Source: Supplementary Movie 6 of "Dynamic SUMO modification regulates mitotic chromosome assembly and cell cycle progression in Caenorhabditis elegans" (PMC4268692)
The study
The authors film the first mitotic division of C. elegans embryos and use RNAi against enzymes that attach or remove the small protein modifier SUMO, to test what SUMO does in cell division.

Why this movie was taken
It appears to be the untreated reference for embryos depleted of SUMO proteases by RNAi; the caption names no RNAi. The embryo expresses mCherry-SUMO(GG), a processed, conjugatable SUMO, and GFP-H2B, a histone marking chromatin. Widefield or confocal live imaging, one frame every 10 s, 24 frames (about 4 min); no clock or scale bar is visible in the frames supplied. The caption lists three panels (mCherry, GFP, merge), but those frames show two greyscale panels of the same embryo above a grey line, with a black area below. Left is most likely GFP-H2B and right mCherry-SUMO; this assignment, and the absence of RNAi, are not certain.

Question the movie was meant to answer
Where is SUMO relative to chromatin during the division, and does its signal there change over time?

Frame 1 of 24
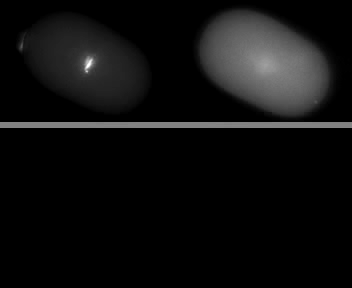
The one-cell C. elegans embryo is in late prometaphase or early metaphase, gathering its chromosomes onto a spindle for its first mitosis. GFP-H2B, probably the left panel, shows chromatin as a short bar roughly across the embryo's long axis, with a small clump at one end and fuzzy edges, so alignment may be incomplete. The H2B spot at one end of the embryo is probably a polar body, which would mark the anterior. Worm chromosomes are holocentric: kinetochores form along their length, and spindle microtubules align the sister chromatids before pulling them apart.

SUMO is attached to target proteins by an E1, the E2 UBC-9 and E3 ligases such as GEI-17, and removed by ULP proteases, so conjugation can be reversed within minutes. The reporter carries the exposed GG end needed for conjugation, but its fluorescence alone cannot separate free from attached SUMO. Here mCherry-SUMO fills the cytoplasm, with only a faint, broad enrichment around the chromosome region. That fits a large soluble pool after nuclear envelope permeabilisation, with little SUMO yet concentrated on chromatin, although out-of-focus cytoplasmic signal could hide a weak chromosomal pool. The test is whether SUMO gathers on or between the chromosomes as they segregate, and then leaves.

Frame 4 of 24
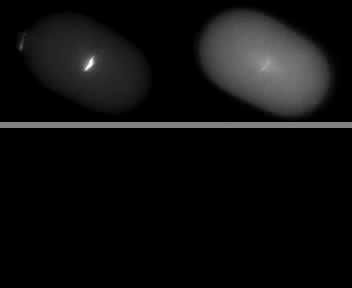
The chromosomes have finished congressing and the embryo is now in metaphase, with SUMO beginning to concentrate on them. Over about 20-30 s (the opening image is held for two frames) the H2B-marked clump at one end and the loose chromatin alongside joined the main mass, leaving a single compact plate. Microtubule pulling at the holocentric kinetochores and motor pushing along the chromosome arms probably drove this alignment.

Over the same interval, mCherry-SUMO changed from a diffuse central haze to a faint, narrower bar matching the plate in position and tilt, first hinted at about 10 s earlier. SUMO is probably being conjugated to chromosome or kinetochore proteins faster than ULP proteases remove it: in the companion ubc-9(RNAi) embryo the haze is present but no bar forms on an equally clear plate. Simple bleed-through from GFP is unlikely, since bright H2B in the first frame had no such SUMO bar, but tighter chromosome packing could sharpen a weak signal already there. Most SUMO remains cytoplasmic. Sister chromatids have not visibly separated, so this enrichment precedes anaphase.

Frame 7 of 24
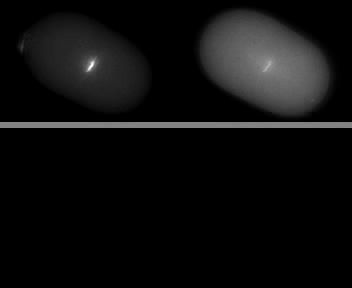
The embryo is holding in metaphase while SUMO keeps gathering at the plate. Over these 30 s, GFP-H2B remains a single bar with no paired sister masses, so anaphase has not visibly begun. Cohesin presumably still holds the sisters together while kinetochore microtubules pull them toward opposite poles. The plate's changing bend and slightly frayed end could reflect this tension, spindle rocking or a shift in focus.

The mCherry-SUMO bar rises by almost half and narrows to about the width of the plate, still matching its position and tilt. The surrounding haze shrinks as the bar grows, and the total SUMO excess around the plate hardly changes, so SUMO appears to be captured from the pool already in the spindle region. Total H2B does not rise in parallel, which argues against bleed-through; its peak is saturated, so tighter packing is harder to judge. Net conjugation on chromosome-associated proteins is the likelier cause, although focus may contribute. At this resolution, SUMO on chromatin cannot be separated from SUMO on kinetochores or between sisters.

The plate also drifts slightly away from the presumed polar body, by little more than 1% of embryo length. This could be early posterior spindle displacement, known in this division.

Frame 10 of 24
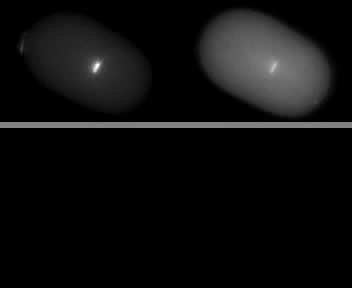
The embryo is probably at the metaphase-to-anaphase transition. GFP-H2B stays a narrow, straightening plate for about 20 s, then in the last 10 s thickens along the spindle axis and becomes shorter and uneven. The sisters may be starting to part, which would mean separase has begun cleaving cohesin, but two distinct chromatin masses are not yet resolved, so plate tilt or defocus could also widen it.

mCherry-SUMO strengthens by about a quarter in the first 20 s and then levels off. It keeps matching the plate in position and width, broadening slightly with H2B in the last 10 s, so nothing here places SUMO on a narrower, inter-sister layer. Conjugation on the plate has probably come close to balance with ULP removal.

The plate has moved a further 4% of embryo length from the presumed polar body while the embryo's outline stayed put, strengthening the case for posterior spindle displacement by stronger cortical dynein pulling on the posterior aster.

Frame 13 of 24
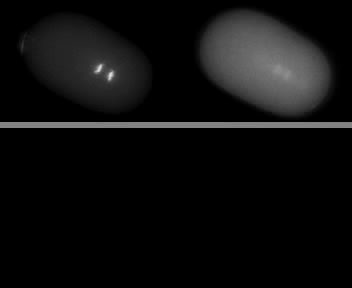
Anaphase has begun: the sister chromatids have parted, and SUMO's concentrated metaphase signal is rapidly dispersing. Within 10 s GFP-H2B resolves into two parallel bars, and their gap then widens steadily. Most of the movement is by the posterior set, while the anterior set stays near the old plate, consistent with posteriorly biased cortical pulling. In this division, spindle elongation is known to drive most segregation, with a smaller contribution from chromosomes moving toward the poles [PMC12621997].

At first separation, mCherry-SUMO weakens into two faint bars accompanying the sisters. It then blurs into a haze spanning both sets and the gap, and ends as two dim patches broader than the chromatin; SUMO in the gap is still more than half as strong as on the sets, where H2B is nearly absent. SUMO's contrast on the sets falls by more than half in 30 s while total H2B holds steady and stays sharp, arguing against dilution or defocus alone. ULP proteases are probably removing SUMO faster than it is conjugated: in the companion ulp-4(RNAi) embryo a larger share of the metaphase signal stays on the separating sets. Release of SUMO-bearing proteins into the gap probably contributes.

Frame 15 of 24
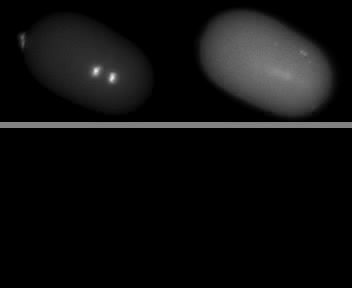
The embryo is progressing through anaphase, moving the sister chromatid sets apart while the remaining concentrated SUMO no longer follows the chromatin closely. The gap between the GFP-H2B masses widens by nearly a third in 20 s, and both sets now move outward. Their axis also swings by about 9 degrees, crossing the embryo's long axis from a slight tilt on one side to a slight tilt on the other, probably spindle rocking from the alternating cortical dynein pulls known in this division. The bars become shorter and rounder, which may reflect clustering toward the poles, though focus contributes.

mCherry-SUMO ends as a faint streak running along the spindle axis from one sister set to the other, including the gap. This hints at a small midzone pool, perhaps on proteins transferring there from chromosomes as ULP proteases strip the rest. Free SUMO in the spindle region could add to it, but the companion ubc-9(RNAi) embryo shows only a weaker, broader haze there. The deeper loss of both signals midway is a focus lapse, since both partly return. A few cortical SUMO specks in the posterior half may only have come into focus.

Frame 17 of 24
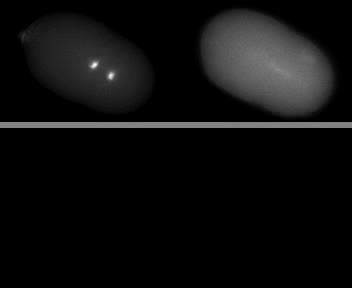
The embryo is still in anaphase, and its spindle is rocking as it elongates. The GFP-H2B sets separate by only about an eighth more over 20 s, slower than before. Both first shift sideways together, then the anterior set continues while the posterior set swings back, tipping the division axis by about 11 degrees across the embryo's long axis to the side opposite its previous tilt. The posterior set briefly dims alone, probably because that end dips out of focus. Alternating dynein pulls on the asters would explain this motion.

mCherry-SUMO dims, then reappears as a thin streak that turns with the spindle and runs at nearly even strength through both sister sets and the gap between them. Because the gap lacks H2B, this modestly strengthens the case for a midzone pool, though contrast is weak. AIR-2 (Aurora B), which can be SUMO-modified in vitro [PMC6138424], is one candidate: in the companion embryo carrying GFP-AIR-2, AIR-2 and a SUMO streak occupy the same midzone.

The posterior specks fade with focus. One flank flattens slightly, too little to call a cleavage furrow.

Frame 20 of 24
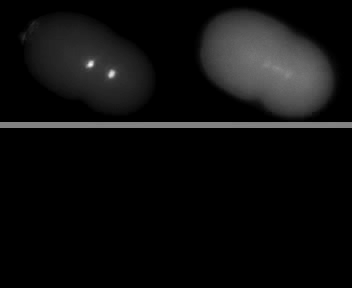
Cytokinesis has begun while the embryo finishes anaphase. One flank indents visibly by 10 s and deepens with each frame, and the opposite flank follows more shallowly, so the earlier flattening was probably its start. The furrow plane passes between the GFP-H2B sets and lies slightly toward the posterior, preparing a larger anterior and a smaller posterior daughter. Spindle microtubules and centralspindlin are known to direct RhoA and myosin to this site; one-sided ingression is usual in this zygote and depends on anillin [PMC12013513]. The sets separate by nearly another fifth while the posterior one swings back and forth, reversing the axis tilt from frame to frame by up to 20 degrees, so spindle rocking continues. H2B stays compact, with no sign yet of decondensation.

mCherry-SUMO sharpens into a streak with a central segment and, by the end, faint spots matching both sister sets. The central segment lacks H2B, which rules out GFP bleed-through there and supports a midzone pool. The end spots could be residual or renewed chromatin SUMO, although focus or slight bleed-through may contribute.

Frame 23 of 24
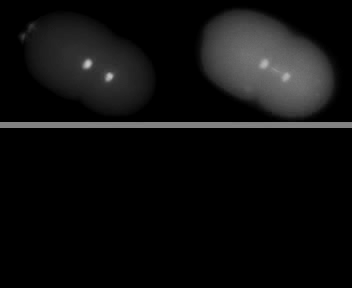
The embryo is entering telophase, with SUMO returning to the chromatin as the daughter nuclei begin to form. The GFP-H2B sets move apart by less than a tenth over 30 s, so spindle elongation is nearly finished. Each set swells and dims, and the posterior one becomes lobed, suggesting early decondensation, though focus may contribute.

mCherry-SUMO strengthens frame by frame on both sets until they stand out clearly from the cytoplasm. Because H2B dims meanwhile, bleed-through cannot explain the rise, and the earlier end spots now look like renewed accumulation, not residue. Reforming nuclear envelopes probably import free SUMO; new conjugation on chromatin could add to it, and this reporter cannot separate the two.

A thin SUMO streak persists between the sets, now distinct from both and lying about level with the furrow. This strengthens the midzone interpretation, with AIR-2 still only a candidate. The shallower flank indents further, but cytokinesis is far from complete.

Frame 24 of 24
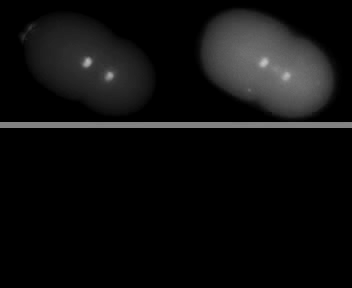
The embryo remains in telophase, and SUMO is still accumulating on its two forming nuclei while the spindle and furrow almost stand still. The GFP-H2B sets barely move apart and the furrow hardly deepens, so spindle elongation is almost over but the daughters are still joined. Both sets dim slightly with softer edges, which fits continuing decondensation, but the posterior set's lobes blur as well, so a focus shift probably contributes.

mCherry-SUMO rises by about another sixth on the anterior set and slightly on the posterior one, although H2B falls on both, so the gain is unlikely to come from focus or bleed-through. Its thin midzone streak softens to a hazy patch with little loss of strength. With softer focus and only one frame, this cannot be called removal by ULP proteases.

Over the whole division, SUMO builds up on the metaphase plate, disperses within tens of seconds of sister separation, leaves a weak midzone pool and returns to chromatin in telophase. That timing fits regulated conjugation and removal, but the movie does not show enzyme activity or identify the targets.

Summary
Before anaphase, the one-cell embryo holds sister chromatids together on a spindle. It then separates them and divides asymmetrically, while SUMO on chromosome-associated proteins is probably set by the balance of UBC-9-dependent conjugation and ULP proteases. At 0 s, the GFP-H2B-marked chromosomes were still gathering and mCherry-SUMO was mostly cytoplasmic, with a haze around them. By 30 s (about 20 s of real change, because the first image is held for two frames) they formed a plate with a faint SUMO bar. The bar strengthened until about 80 s as the haze shrank and the plate drifted posteriorly. Sisters separated at about 100 s. SUMO briefly accompanied both sets, then dispersed by about 120-140 s, leaving a thin streak along the spindle axis. The sets kept separating and rocking across the long axis, probably through cortical dynein pulls on the asters. A furrow was evident from about 170 s, deeper on one flank. From about 200 s to the end, SUMO rose on both chromatin sets as H2B dimmed and swelled, suggesting telophase decondensation. At 230 s the daughters were still joined.

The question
SUMO changes both its amount and its place relative to chromatin. It is barely enriched in frame 1, forms a bar matching the plate in position and width in frames 4-10, and loses its sharp chromatin pattern by frames 13-15, while H2B remains compact. A weak streak then runs through the sets and the gap, with the part between them distinct in frames 20-23, and SUMO stands out on both sets by frames 23-24. The companion ubc-9(RNAi) embryo forms no plate bar and no streak, so both probably depend on conjugation; one ulp-4(RNAi) embryo keeps a larger share of SUMO on the separating sets, which fits removal by ULP-4. The movie answers clearly that the signal is dynamic, but only partly where it sits: kinetochores, chromosome arms and the space between sisters are not resolved, H2B is saturated on the plate, and focus varies. Free and conjugated SUMO look alike within this embryo, and the panel assignment and the absence of RNAi are inferred.

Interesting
SUMO persists between the separating sisters where H2B is absent (frames 15-23). Modified proteins, possibly including AIR-2, may move to the midzone; the companion GFP-AIR-2 embryo shows both there, but another untreated embryo with GFP-H2B shows no clear late streak. I am fairly confident of the pool here, but not of its identity or how constant it is. Several embryos with tagged AIR-2 and SUMO, and a conjugation-defective SUMO control, would test this.

SUMO returns to chromatin within about 30 s in telophase (frames 20-23) and is still rising in frame 24, as H2B dims. Import into reforming nuclei could do this without new conjugation. At the same time after sister separation the ubc-9(RNAi) embryo has much less, so conjugation may contribute, but its nuclei start to gain SUMO slightly later and one embryo cannot decide. The rise is clear, its cause is not. A nuclear-envelope marker, a nuclear-import reporter and conjugation-defective SUMO would separate the two, as would photobleaching to compare mobility.

The furrow cuts in mainly from one flank (frame 18 onward). Uneven cortical myosin or anillin, or a spindle lying nearer that side, could bias it; anillin is known to make furrowing one-sided in this zygote [PMC12013513]. I am confident of the asymmetry in this plane, but not in three dimensions. End-on stacks with labelled myosin and microtubules, with and without anillin (ANI-1) depletion, would test this.

